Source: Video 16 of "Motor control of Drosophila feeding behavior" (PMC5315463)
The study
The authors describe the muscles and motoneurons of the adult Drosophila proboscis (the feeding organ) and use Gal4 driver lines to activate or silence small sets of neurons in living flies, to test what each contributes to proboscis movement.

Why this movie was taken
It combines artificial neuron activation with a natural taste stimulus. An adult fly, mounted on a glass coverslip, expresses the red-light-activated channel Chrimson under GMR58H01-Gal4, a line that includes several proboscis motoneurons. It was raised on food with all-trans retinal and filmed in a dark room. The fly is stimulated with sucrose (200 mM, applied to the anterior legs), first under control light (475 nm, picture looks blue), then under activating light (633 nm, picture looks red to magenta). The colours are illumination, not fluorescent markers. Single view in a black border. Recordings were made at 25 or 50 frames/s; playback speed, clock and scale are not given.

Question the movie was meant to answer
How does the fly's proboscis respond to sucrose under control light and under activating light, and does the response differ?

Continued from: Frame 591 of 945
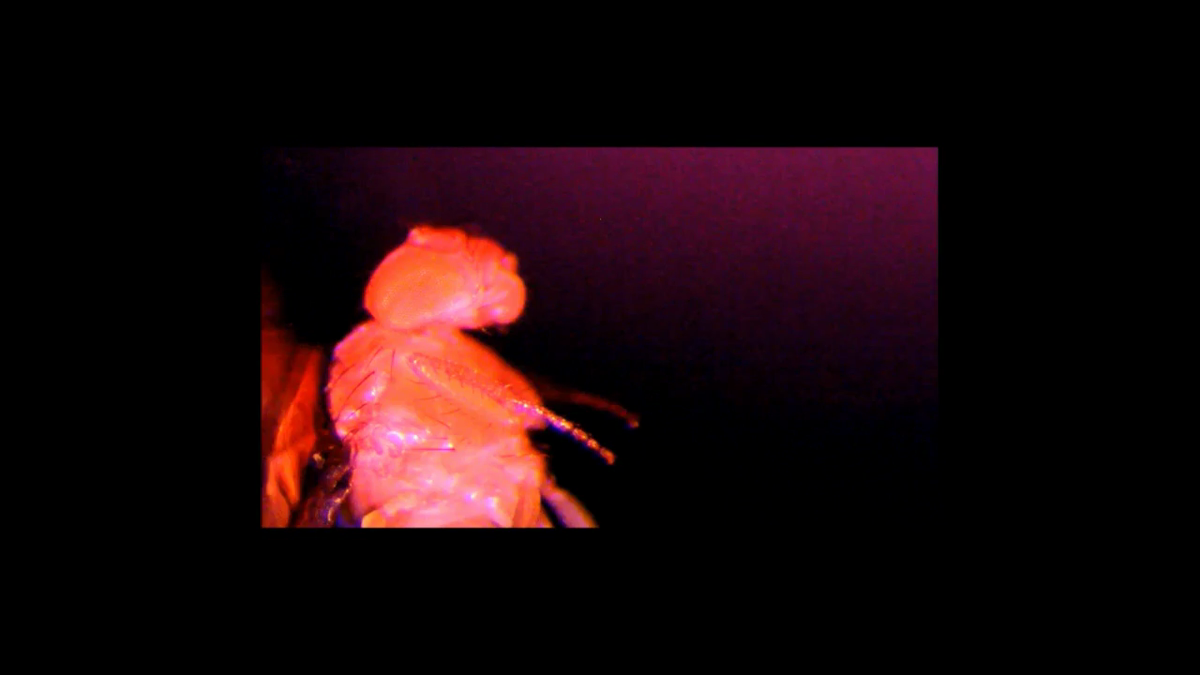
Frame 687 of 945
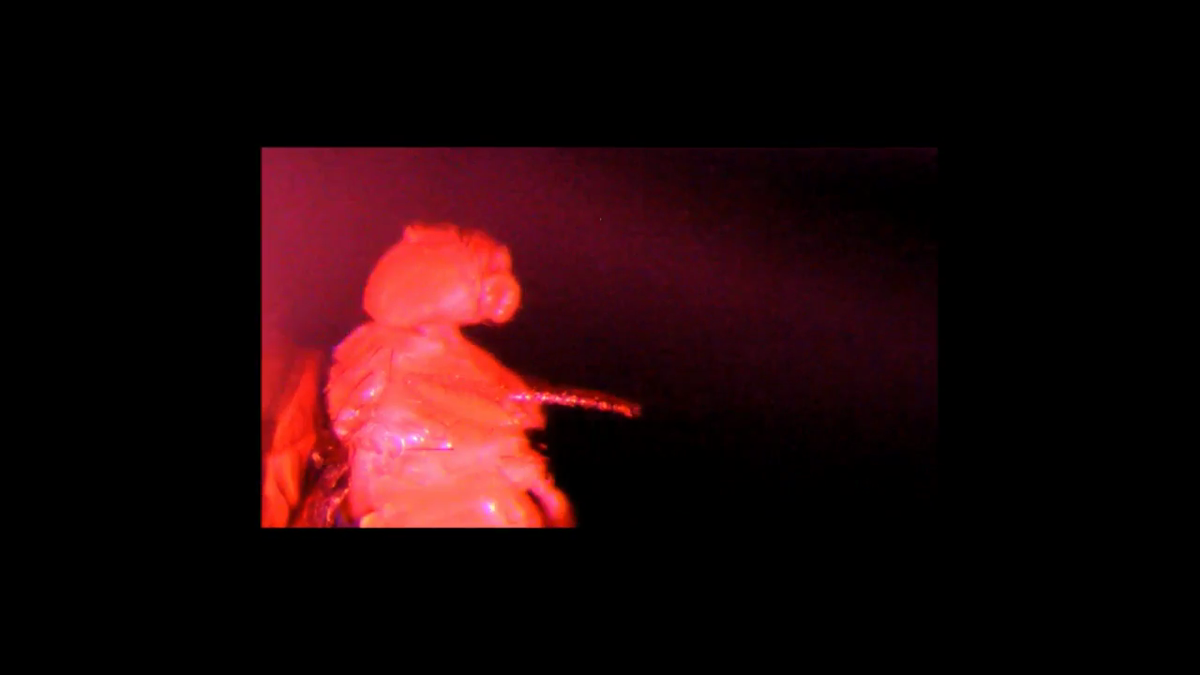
The labella probably open on a still-folded proboscis soon after 633 nm light comes on, as expected if Chrimson drives labellar motoneurons but not a full extension. For the first few frames of activating light the bulge below the antennae keeps its closed, smooth form. Within about ten frames it becomes a rounded lobe with a rim around a central hollow, and it holds this form long after the legs have settled. The light was already steady before the change, so brighter illumination does not explain it. In another fly of the same study, warming TrpA1-expressing GMR58H01 neurons spreads the labella into a disc on a folded proboscis, and cooling closes them again. In other work, the motoneuron of labellar muscle 7 opens the two lobes (PMC7316511); which motoneuron acts here cannot be told. The rostrum does not swing out and no haustellum unfolds.

The forelegs, which had only been twitching, become much more active at the same time. The near foreleg lifts and swings past the face, then settles with the tarsus projecting nearly level, while a more posterior leg keeps shifting. Startle, Chrimson in other neurons, or spontaneous movement could explain this.

By the end a haze spreads around the head, perhaps from the applicator approaching. No contact with the tarsus is visible, so the sugar response remains untested.

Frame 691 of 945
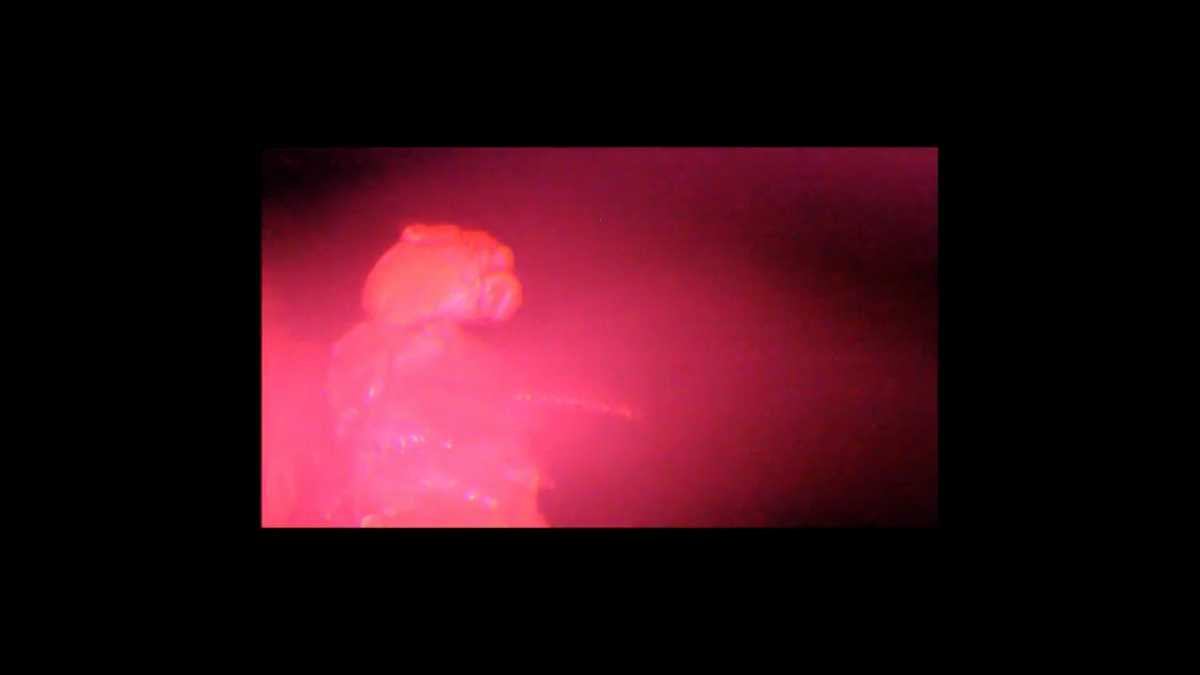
The fly keeps its proboscis folded under 633 nm light while the applicator is probably coming close. The rounded mouthpart lobe stays seated below the antennae, and its central dimple persists, which supports a held posture rather than a passing twitch, as expected if Chrimson keeps some proboscis motoneurons firing. The dimple's rim looks slightly more open, but the change is too small to call labellar spreading.

The near foreleg holds its angle, with the tarsus still projecting, so nothing has visibly pushed it. Farther back, a limb that stood out beside the body disappears from that outline within one frame, probably drawn in quickly, so leg motoneurons remain active.

The spreading haze, probably scatter from an out-of-focus applicator, veils the thorax and tarsus, so contact cannot be judged. With so few frames elapsed, the missing extension does not yet show that activation blocks the sugar reflex.

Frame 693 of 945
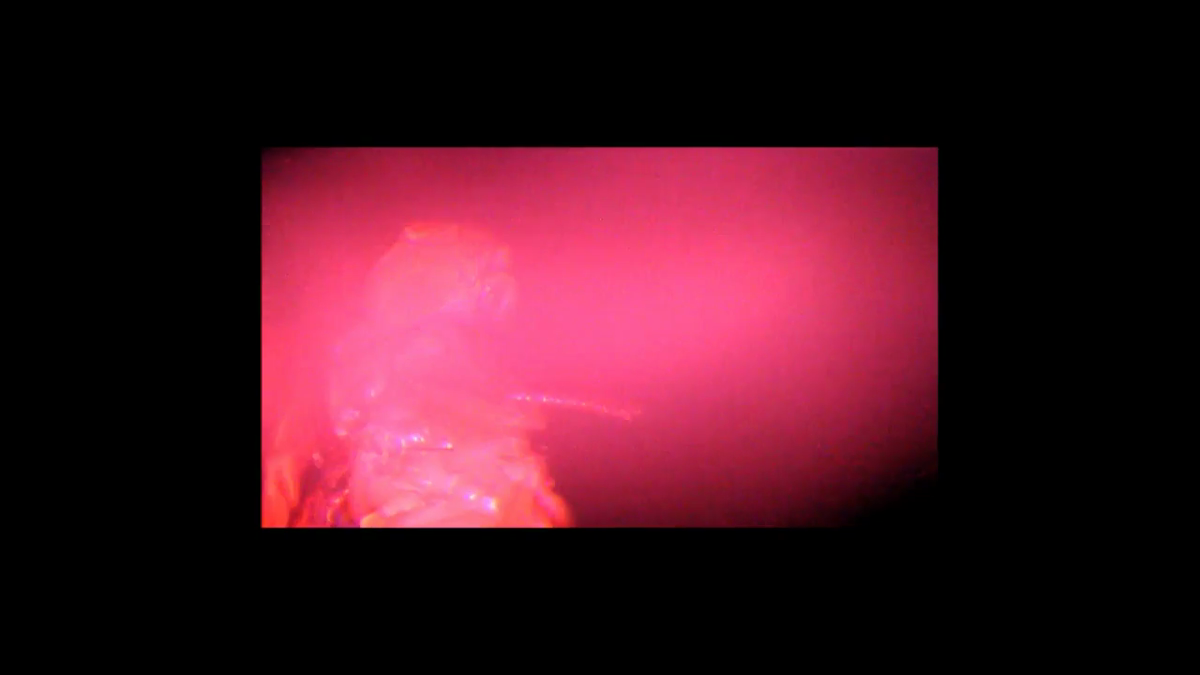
The fly shows no visible proboscis response: the proboscis stays folded under 633 nm light, and the near foreleg holds its angle with the tarsus projecting free. Only two frames have passed, so even if sugar had just reached the taste bristles, there would be little time for the signal to travel from leg to brain and build force in the rostrum muscles. The mouthpart lobe can still be made out below the antennae, but haze now veils its dimple, so a small labellar movement could be missed.

The haze thins over the hind body and spreads over the head and the space in front of it, as if the out-of-focus applicator were sweeping forward. The tarsus is not deflected, so contact is not evident. A more posterior limb stands out beside the body again, so the leg that was drawn in is probably moving back out and its motoneurons remain active.

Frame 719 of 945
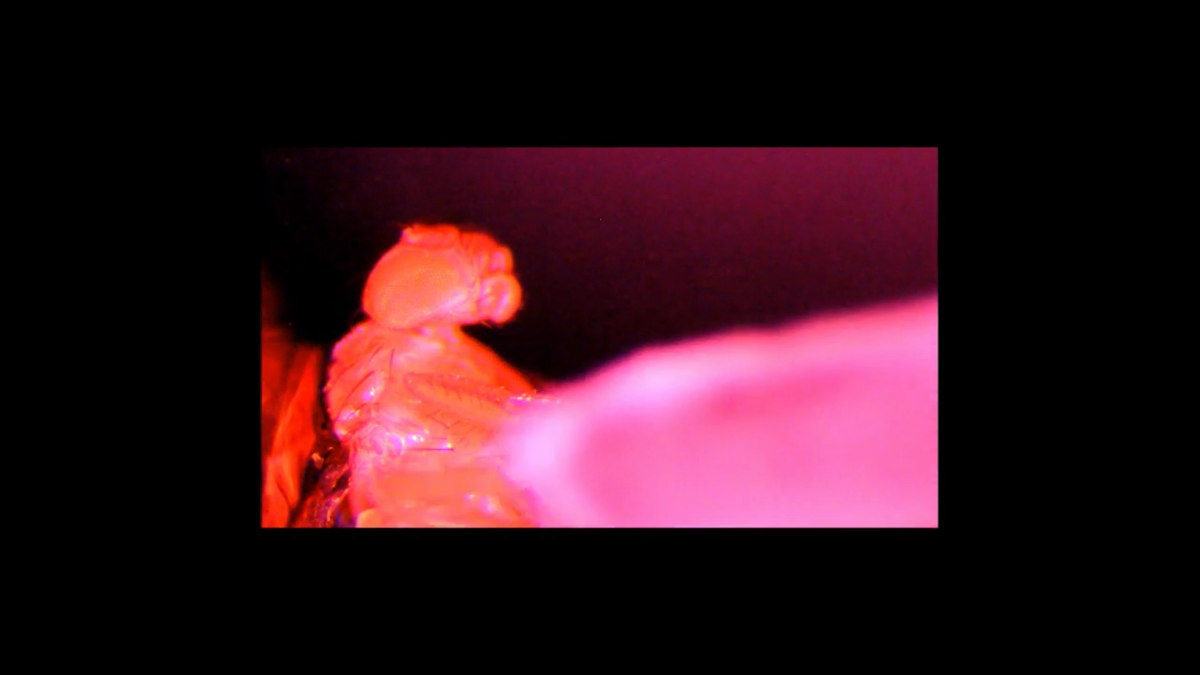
The fly keeps its proboscis folded under 633 nm light as the sucrose applicator moves in over its forelegs. The applicator sweeps down past the mouthparts and sharpens steadily, so it is nearing the fly's own depth. By the end it covers nearly all of the projecting tarsus. Sugar is therefore probably reaching the taste bristles now or very soon, but the tarsus is hidden and contact is not resolved.

Once the head clears, the mouthparts are again a rounded lobe with a ring-like rim around a central hollow, and this shape holds while the applicator descends. That favours sustained motoneuron drive, probably holding the labella open on a folded proboscis. No rostrum swing or haustellum unfolding follows.

In the control recording, extension began only after the applicator had been pulled away from the foreleg. The absence of extension this early, with the applicator still arriving, therefore does not yet show that Chrimson-driven firing opposes the reflex.

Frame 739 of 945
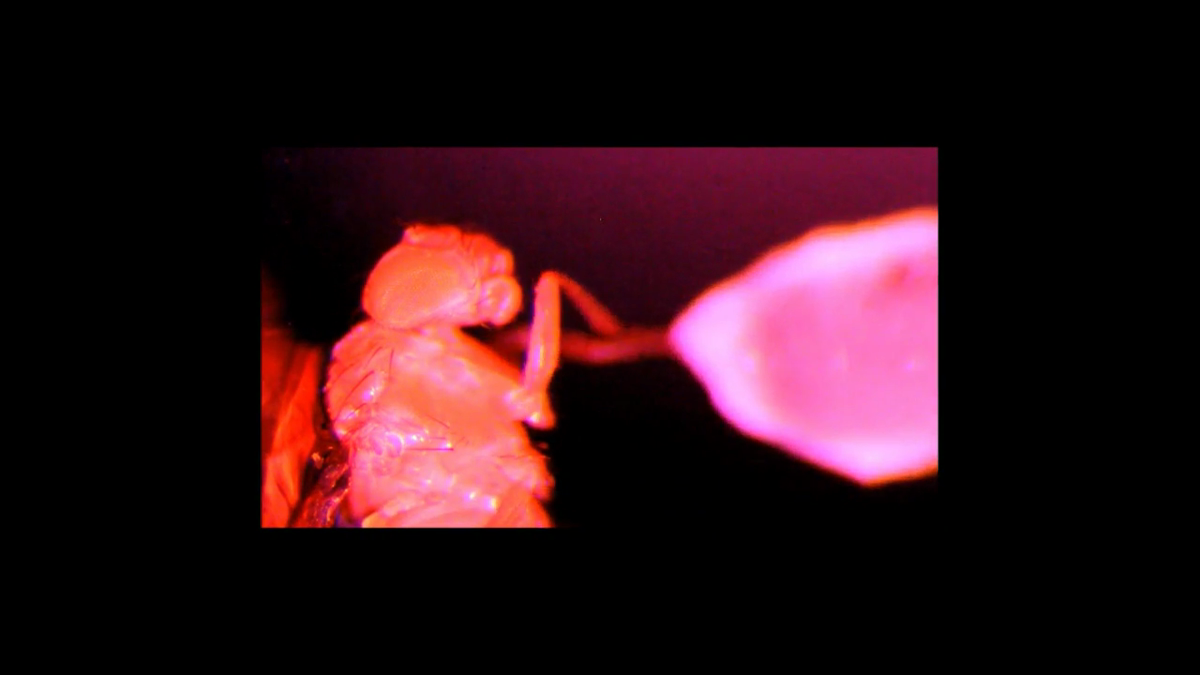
The fly brings its forelegs onto the sucrose applicator while its proboscis stays folded, so leg and proboscis outputs have come apart under 633 nm light. The near tarsus meets or overlaps the applicator tip as it sharpens and backs off. The leg then unfolds rapidly from the thorax, its knee rising in front of the mouthparts and its outer segments slanting toward the tip, while the dimmer far foreleg stretches straight to it. Both then hold nearly still. This could be reaching for a foothold, or the tarsi clinging as the applicator withdraws.

Sugar neurons are now probably being stimulated, more convincingly than before, although wetting is not resolved. The rounded mouthpart lobe keeps its shape and position, with no rostrum swing or haustellum unfolding. Since the legs move freely, general paralysis is not the reason. Chrimson-driven motoneurons may be holding the proboscis against the reflex, but a slow response or a lack of taste-driven excitation remains possible.

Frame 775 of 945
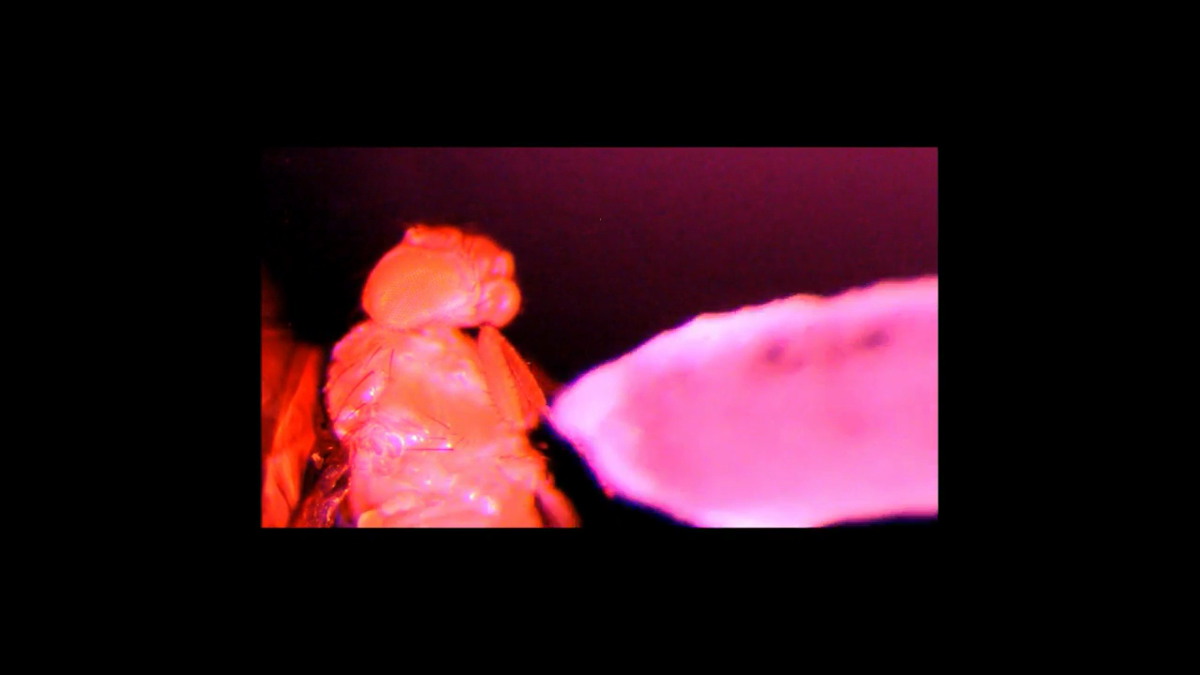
The fly lets go of the sucrose applicator and is then presented with it again, yet its proboscis stays folded under 633 nm light. Both forelegs first stay stretched to the tip. As it backs away, the near leg blurs in a fast swing and refolds against the thorax, with its beaded tarsus angled down and free. That quick release fits tarsi that had been clinging, which makes earlier wetting of the taste bristles more likely.

The applicator then returns lower: the far tarsus lies across its tip, and soon the applicator, now sharply focused, hides most of both tarsi. Sugar contact is probably renewed, although wetting is still not resolved.

The rounded mouthpart lobe keeps its place throughout, with no rostrum swing or haustellum unfolding. Absence of extension after the first release weakens the slow-response explanation. Chrimson-driven motoneurons holding the joints against the reflex is now more plausible, but reduced sugar responsiveness in this fly would look the same.

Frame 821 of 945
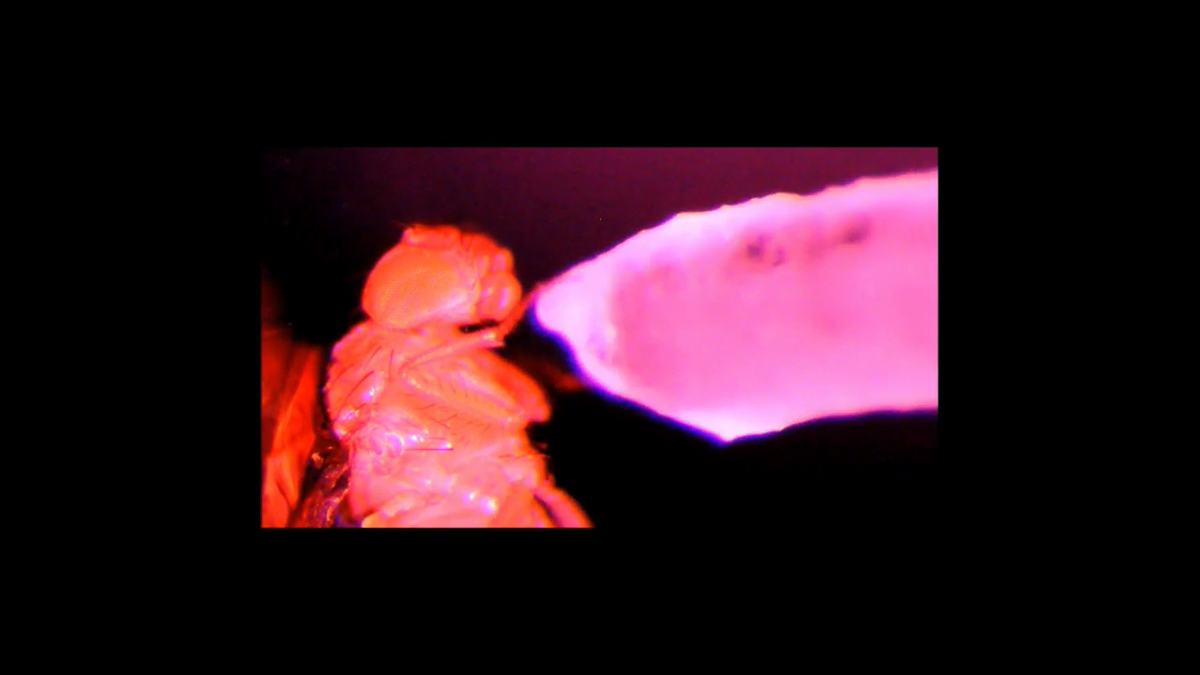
The fly still does not extend its proboscis under 633 nm light, even as the near foreleg makes a large, fast movement and sucrose is offered to both forelegs. The applicator comes forward again, blurs over the legs, then sharpens with the far tarsus stretched to its tip. The near leg's outer segments meanwhile sweep up across the eye, blurred by speed, and settle with the tibia folded back along the femur and the tarsus reaching past the mouthparts. A single sweep could be grooming or struggling.

The applicator is then raised until its tip meets or overlaps that tarsus, close to the mouthparts. Renewed stimulation of leg sugar neurons is likely, though wetting and labellar contact remain unresolved.

The mouthpart lobe stays seated below the antennae, now partly crossed by the tarsus, so small labellar changes could be missed. Repeated presentations without rostrum swing or haustellum unfolding make missed contact less likely and favour Chrimson-driven motoneurons opposing the reflex, but do not exclude reduced taste responsiveness.

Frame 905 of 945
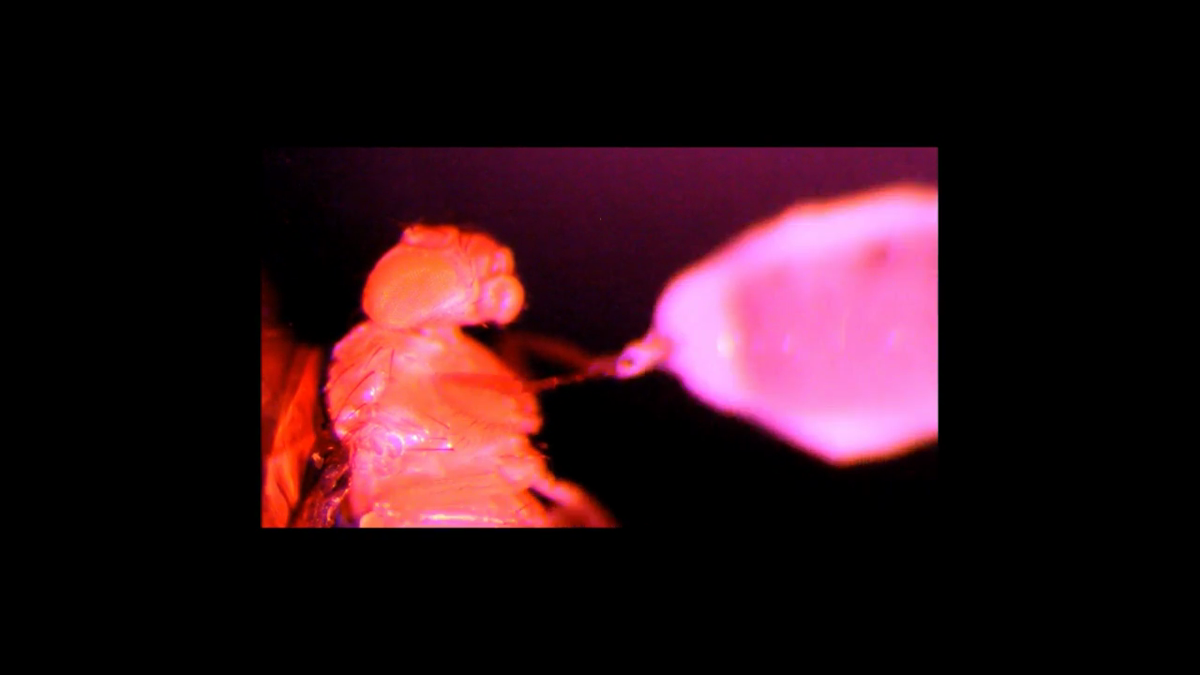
The fly now has the firmest sugar contact of the movie, yet its proboscis stays folded under 633 nm light. The near tarsus stays on the applicator tip as it lowers and backs away, and the foreleg goes from folded back to stretched out beside the far one. The tip is then drawn into a small knob joined to the applicator by a narrow neck, with the tarsi at its other end. This is probably a liquid bridge or wet fibres pulled by the claws. Either way it shows a mechanical attachment, so the taste bristles are very likely wet and missed contact is now a weak explanation.

With the tarsus gone from the face, the mouthpart lobe shows its rounded rim and central hollow again, and neither rostrum nor haustellum swings out. A more posterior leg reaches outward and partly withdraws, so movement elsewhere is intact. Sustained Chrimson-driven firing, probably holding joints against the reflex, fits best, although reduced sugar responsiveness remains possible.

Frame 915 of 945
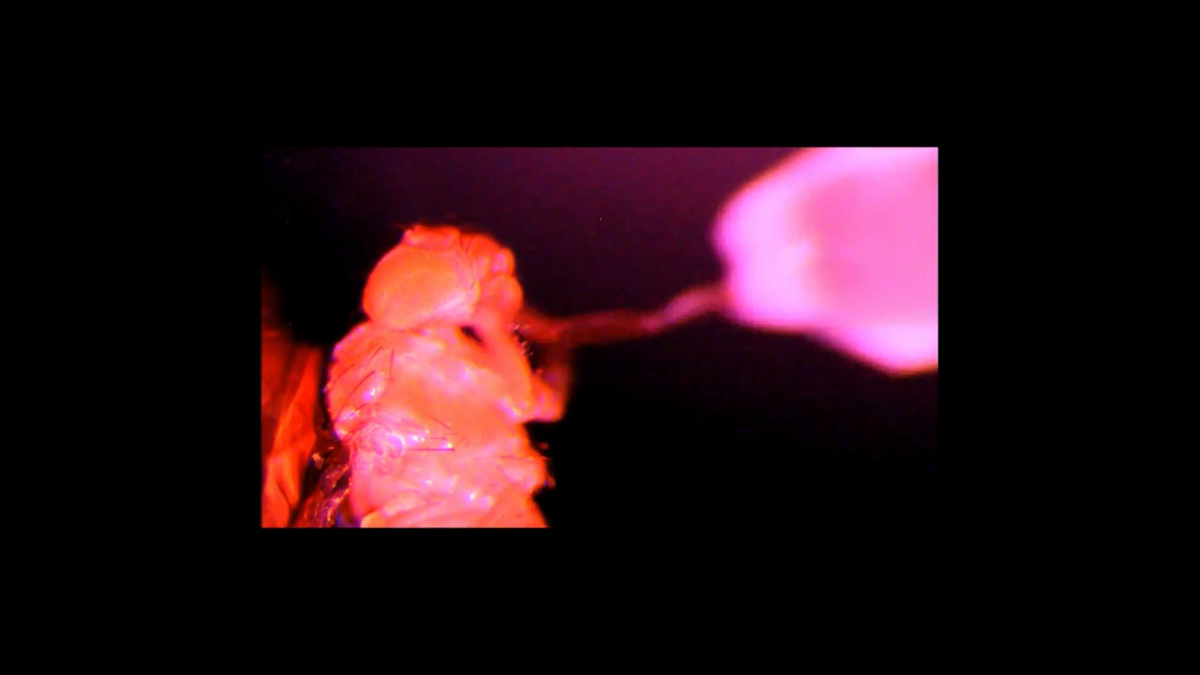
The fly keeps pulling on the sucrose applicator with its forelegs while its proboscis stays folded under 633 nm light. As the applicator rises and backs off, the forelegs follow it up to mouthpart level and hold briefly. The knob at its tip then draws out into a long, thin, bent strand that still joins a tarsus to the applicator. Such a strand favours wet fibres snagged by the claws over the liquid bridge I also considered, since a watery bridge would more likely snap. Prolonged sugar contact is therefore likely, though wetting of individual bristles is unseen.

Just as the strand lengthens, the near foreleg swings up rapidly, blurring across the lower face, while a posterior leg has already drawn in. Leg motoneurons thus remain strongly active. The mouthpart lobe holds its rounded form until the foreleg partly covers it, and no haustellum projects beyond it. This continues to favour Chrimson-driven motoneurons opposing the reflex, although a small labellar movement could now be hidden.

